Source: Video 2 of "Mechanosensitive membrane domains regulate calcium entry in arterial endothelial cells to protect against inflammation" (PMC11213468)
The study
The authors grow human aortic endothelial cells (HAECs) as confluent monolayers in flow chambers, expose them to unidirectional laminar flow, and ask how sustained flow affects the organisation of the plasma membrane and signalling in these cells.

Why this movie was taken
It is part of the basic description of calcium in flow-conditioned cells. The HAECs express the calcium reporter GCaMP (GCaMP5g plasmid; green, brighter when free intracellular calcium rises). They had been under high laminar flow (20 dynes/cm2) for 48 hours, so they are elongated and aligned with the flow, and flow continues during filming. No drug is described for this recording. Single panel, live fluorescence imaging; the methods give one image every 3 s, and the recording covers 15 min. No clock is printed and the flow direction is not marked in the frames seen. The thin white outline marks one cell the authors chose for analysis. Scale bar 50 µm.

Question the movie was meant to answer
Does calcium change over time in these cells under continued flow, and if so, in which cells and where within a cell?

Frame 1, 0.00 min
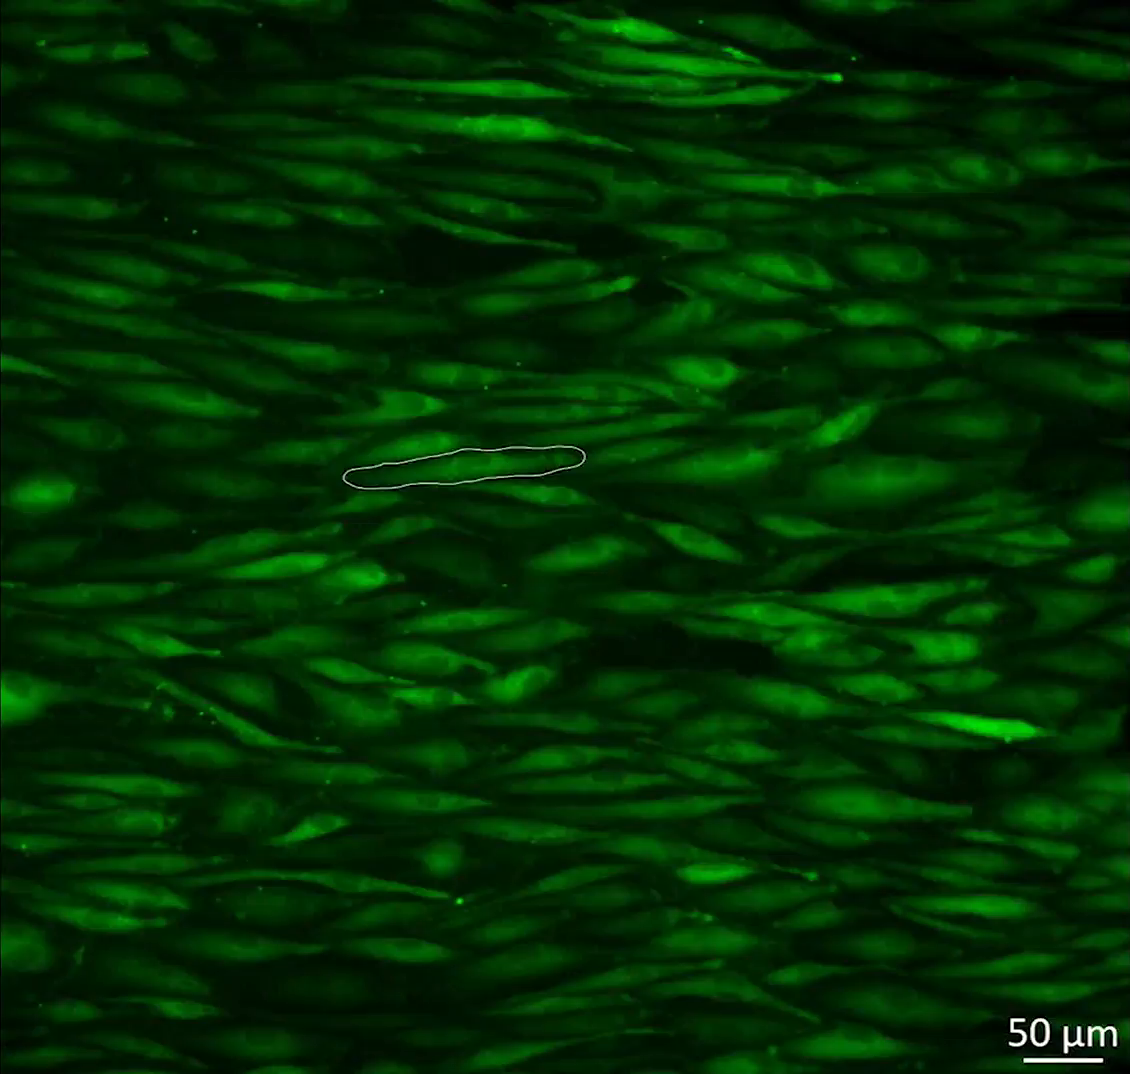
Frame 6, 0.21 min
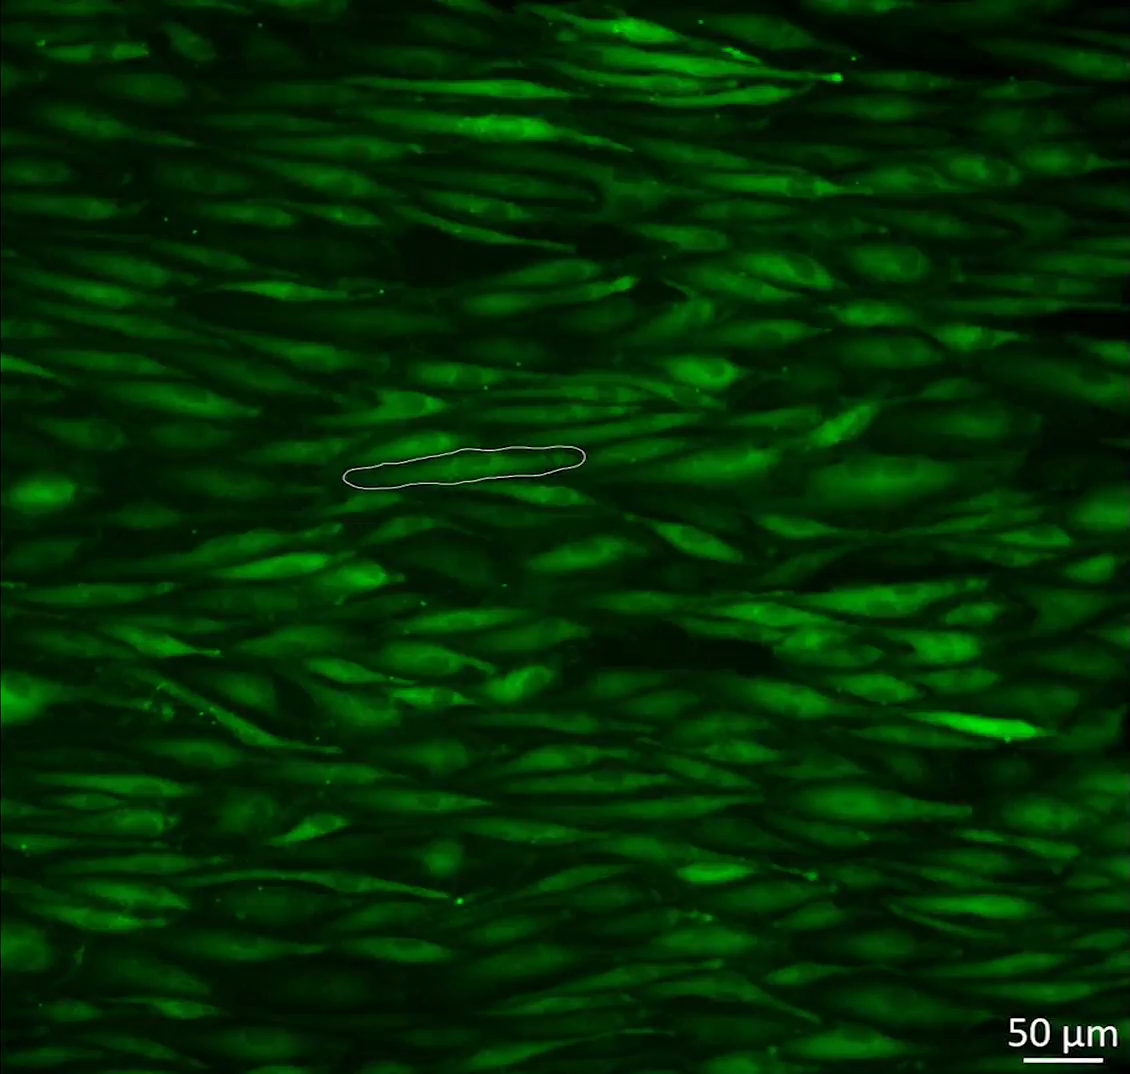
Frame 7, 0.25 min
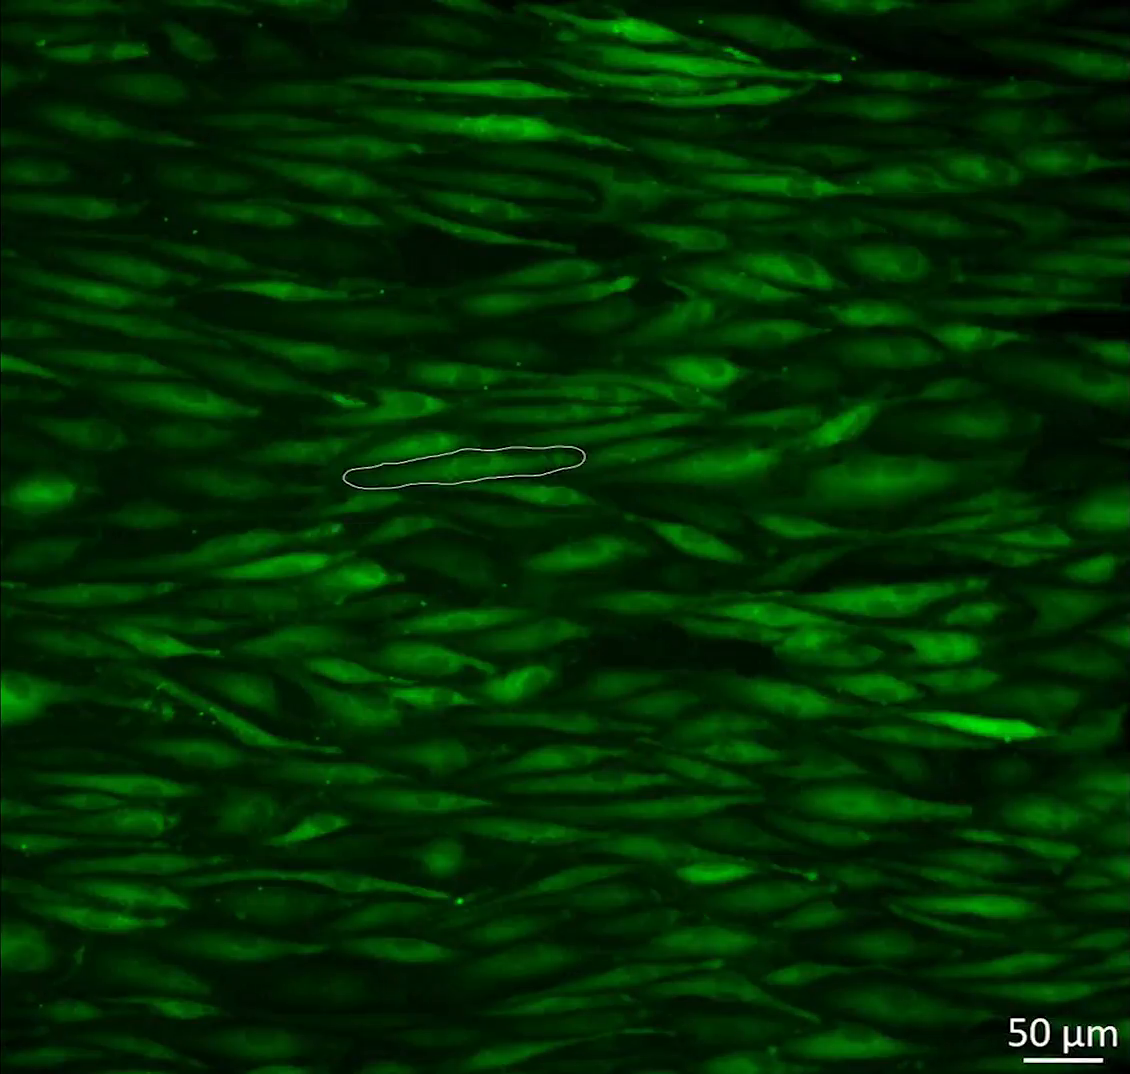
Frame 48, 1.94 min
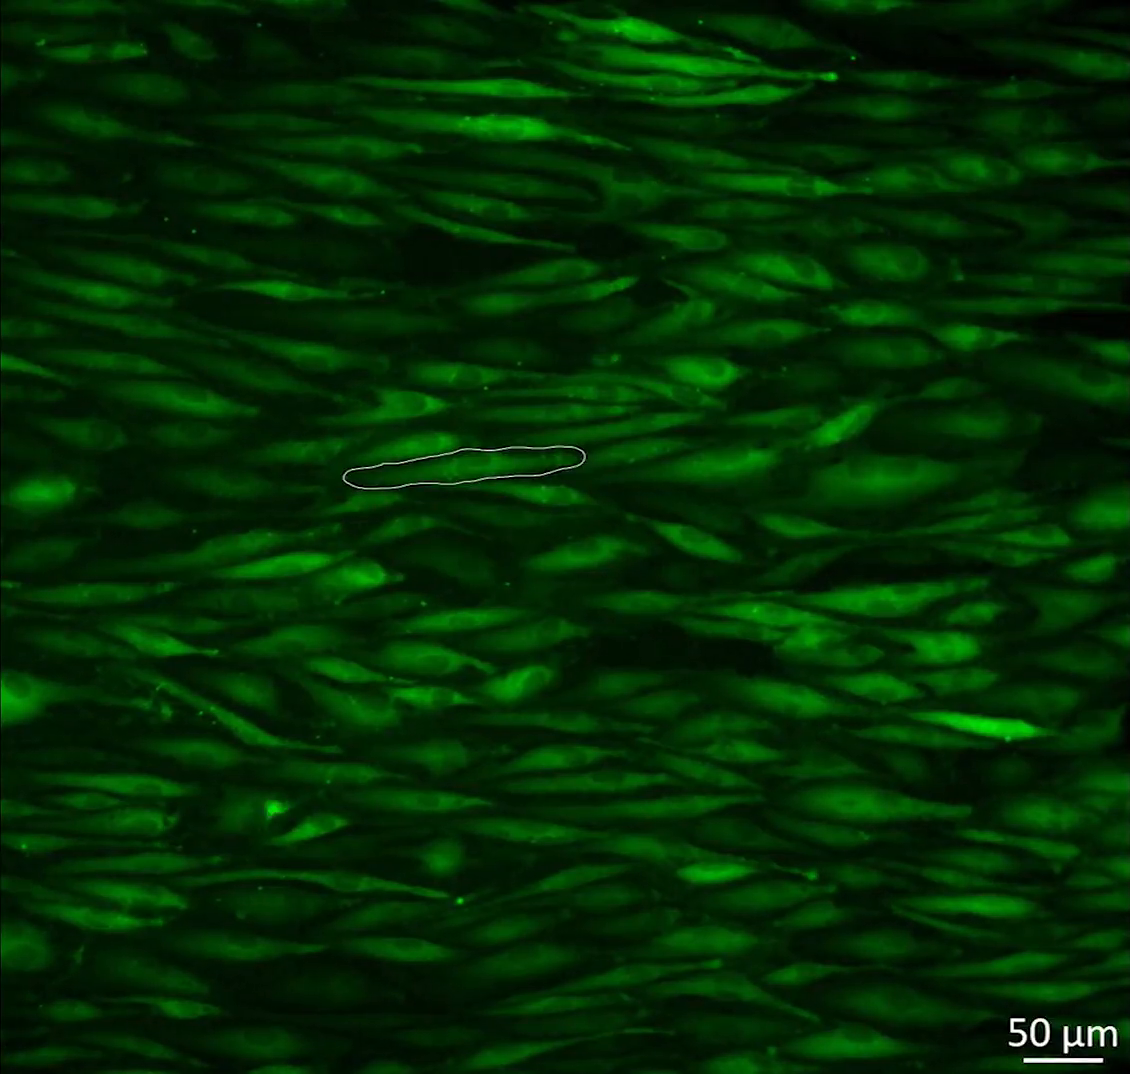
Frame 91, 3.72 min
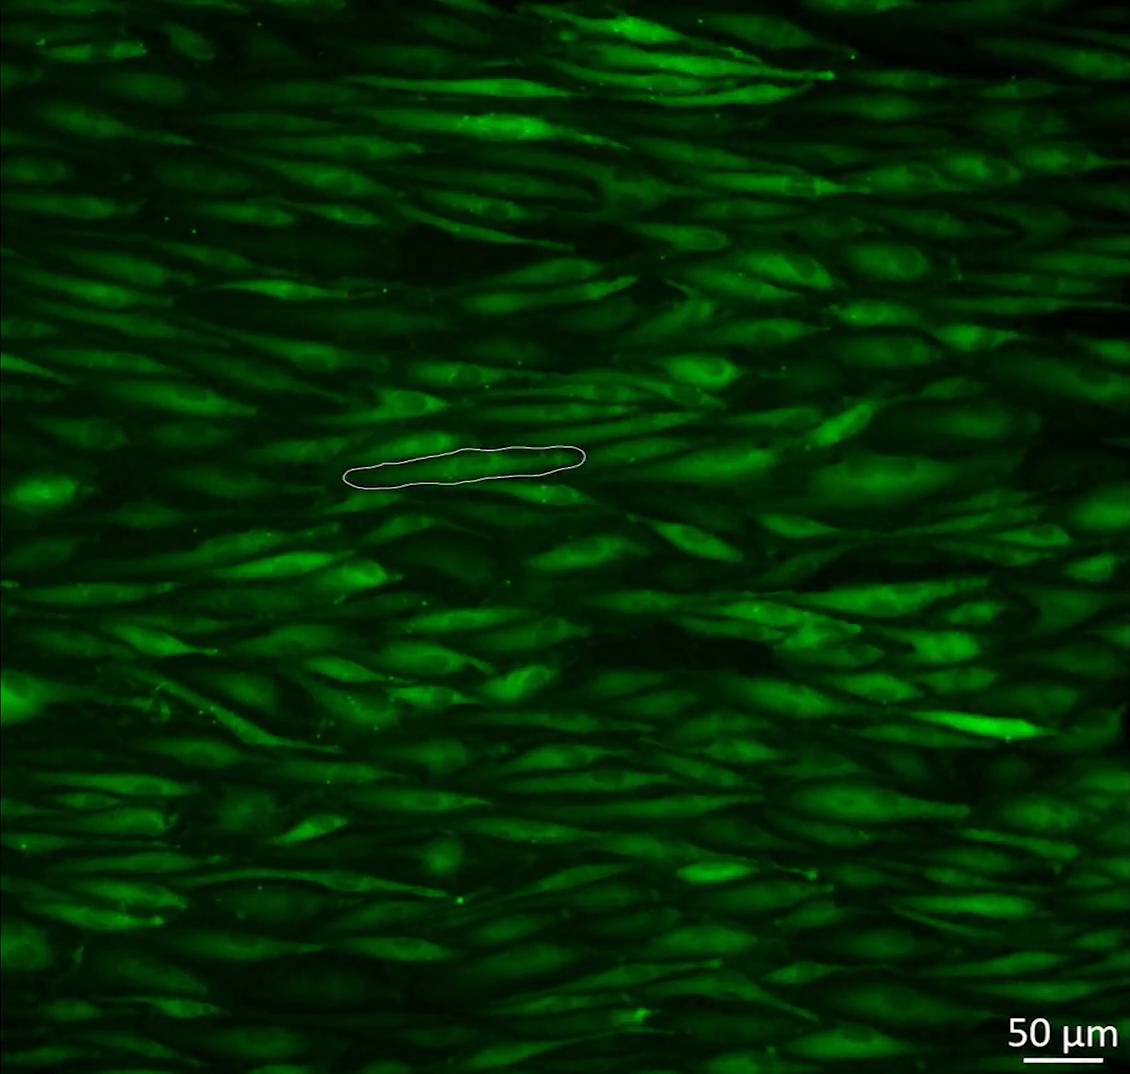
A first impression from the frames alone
Calcium rises stay trapped at one cell end and do not become whole-cell or intercellular waves. Seen: brief GCaMP flashes about 6-20 µm long light the tapered end of single cells, for example near 0.25, 1.94, 5.0, 8.1, 11.9 and 13.6 min. The same cell's body and the adjoining cells stay at baseline. Readable active ends nearly all face one way, and a companion view marks that end of the outlined cell as downstream. Established: flow onset usually evokes large transients, and edge-initiated waves that cross the cell are described. Inference: after 48 h of adaptation the downstream tip may work as a separate calcium compartment, with clustered channels or IP3 receptors and strong local clearance. The authors probably noticed the end bias. The failure of any flash to spread is the less explained part.

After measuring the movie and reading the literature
Calcium flashes stay at the cell's downstream tip
In one outlined artery-lining cell under steady flow, all 8 calcium flashes lit only about the last 40 micrometres of the downstream end and left the rest of the cell unchanged; the source paper already reports and plots this.

Two tests that this claim needs could not be run: imaging fast enough to catch a brief wave, and blocking calcium removal at the tip. What follows is confinement as seen at one image per 15 s, because the 366 frames hold only 61 distinct images.

Within that limit, the first reader is right. In the outlined cell, 8 of 8 flashes brightened the downstream end, by 46% on average in the last tenth, while the upstream 70% stayed within its noise. The signal fell with an e-fold length of about 6 µm, although one of the five largest flashes was still visible near 40 µm. Across this movie, 0 of 114 lit areas were longer than 40 µm at my threshold. Of 17 readable sites in a randomly mirrored montage, 15 lay at the right-hand end, which Video 3 marks as downstream. The body of other cells was not measured cell by cell, and the neighbour test had too few expected coincidences to say anything about spread between cells.

Other movies narrow the claim. Video 1 has mostly short flashes, but 31 of 1,401 detections exceeded 40 µm, in a recording with strong flicker. Video 12 had one 45 µm flash among seven before the agonist. The low-flow Video 4 was only modestly quieter per area, and one cell there, possibly unhealthy, lit up entirely.

The paper plots the finding. Figure 2B separates the outlined cell into a spiking downstream end and a flat remainder. Figure 2C reports over 70% of active cells restricted to the downstream end, yet 23-36% also score upstream and the columns exceed 100%. I could not match the movie's flash times to that trace, so it is weaker evidence against missed waves than it first appears.

Mechanism is the paper's work, not this movie's. EGTA and a TRPV4 blocker suppress the activity, and one trace persists in the store-pump inhibitor CPA. That favours local entry through TRPV4 paired with caveolin-1 and speaks against internal-store IP3 receptors as the source. Why the rise goes no further is inference: little relay, plus buffering and removal.

The nearest other paper opened, PMC7139994, describes small focal TRPV4 events in intact carotid endothelium; PMC6297820 recalls flow-onset waves that start at caveolae and do cross the cell. The authors themselves contrast onset spikes with their sustained tip signals. All that was not found there is one decay length from one cell. The finding is real, already published, and of low added interest.

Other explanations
1. Store-based tip compartment (clustered IP3 receptors), part of the first reader's inference: about 7% as the main source. Against: oscillations in 50 µM CPA, but that is one trace. For: nothing seen.
2. Remnant of a fast whole-cell wave missed between images: about 5%. The needed test, imaging at 10 Hz or faster, cannot be run on these files. For: ~15 s sampling, most flashes fill one image. Against: the authors' trace of this cell, with image times 4 s apart, keeps mid-body and upstream flat through about ten peaks. Caution: that trace's peaks do not match the movie's flash times. The movie's strongest flash (4.93 min) falls between trace peaks, the 404 s peak is at most a weak rise in the movie, and the late movie flash at 12.83 min is strong where the trace is weak. So I cannot confirm that trace and movie share a time base.
3. Focus, motion or compression artefact: under 3%. Against: 114 positive to 1 negative, drift 0.3 px, 25 of 52 sites recurring.
4. Strong local extrusion or buffering as the dominant cause: about 10%; untested.
5. GCaMP5g misses small body rises: possible below about 1% (SD 0.3 on 72); this limits the word 'none' and is compatible with the main account.

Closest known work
PMC11213468 (source; opened): same cell, same restriction, same mechanism tests. Nothing qualitative is left as new; only the ~6 µm decay length from one cell was not found there.
PMC7139994 (nearest other paper; passages opened): intact mouse carotid endothelium; TRPV4 gives a population of small focal events, and TRPV4 signals can grow through store release. Same: local TRPV4 events. Differs: ex vivo, no flow-polarity analysis in the passages read, median basal spread 47 µm2 in wild type.
PMC6297820 (passages opened): summarises earlier work where shear starts calcium influx at caveolae-rich regions and the rise crosses the whole cell. Same: caveolar start. Differs: ATP/P2X4, and it spreads.
PMC5696341 (search listing only): NOTCH1 localises downstream of flow; no tip-flash result in the part shown.

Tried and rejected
The first outline mask failed and was redone with a lower threshold. The first Video 3 tip region was wrong (r = 0.01) and was replaced by a correlation search, which picks the best-matching pixel. Video 1's longest detection (96 µm) looks like slow drift; its counts were not used for rates. Wave speed and direction: dropped, one image per 15 s. Neighbour coincidence: no power, so no claim about intercellular coupling is kept. Matching flash times to the Fig 2B trace: failed.

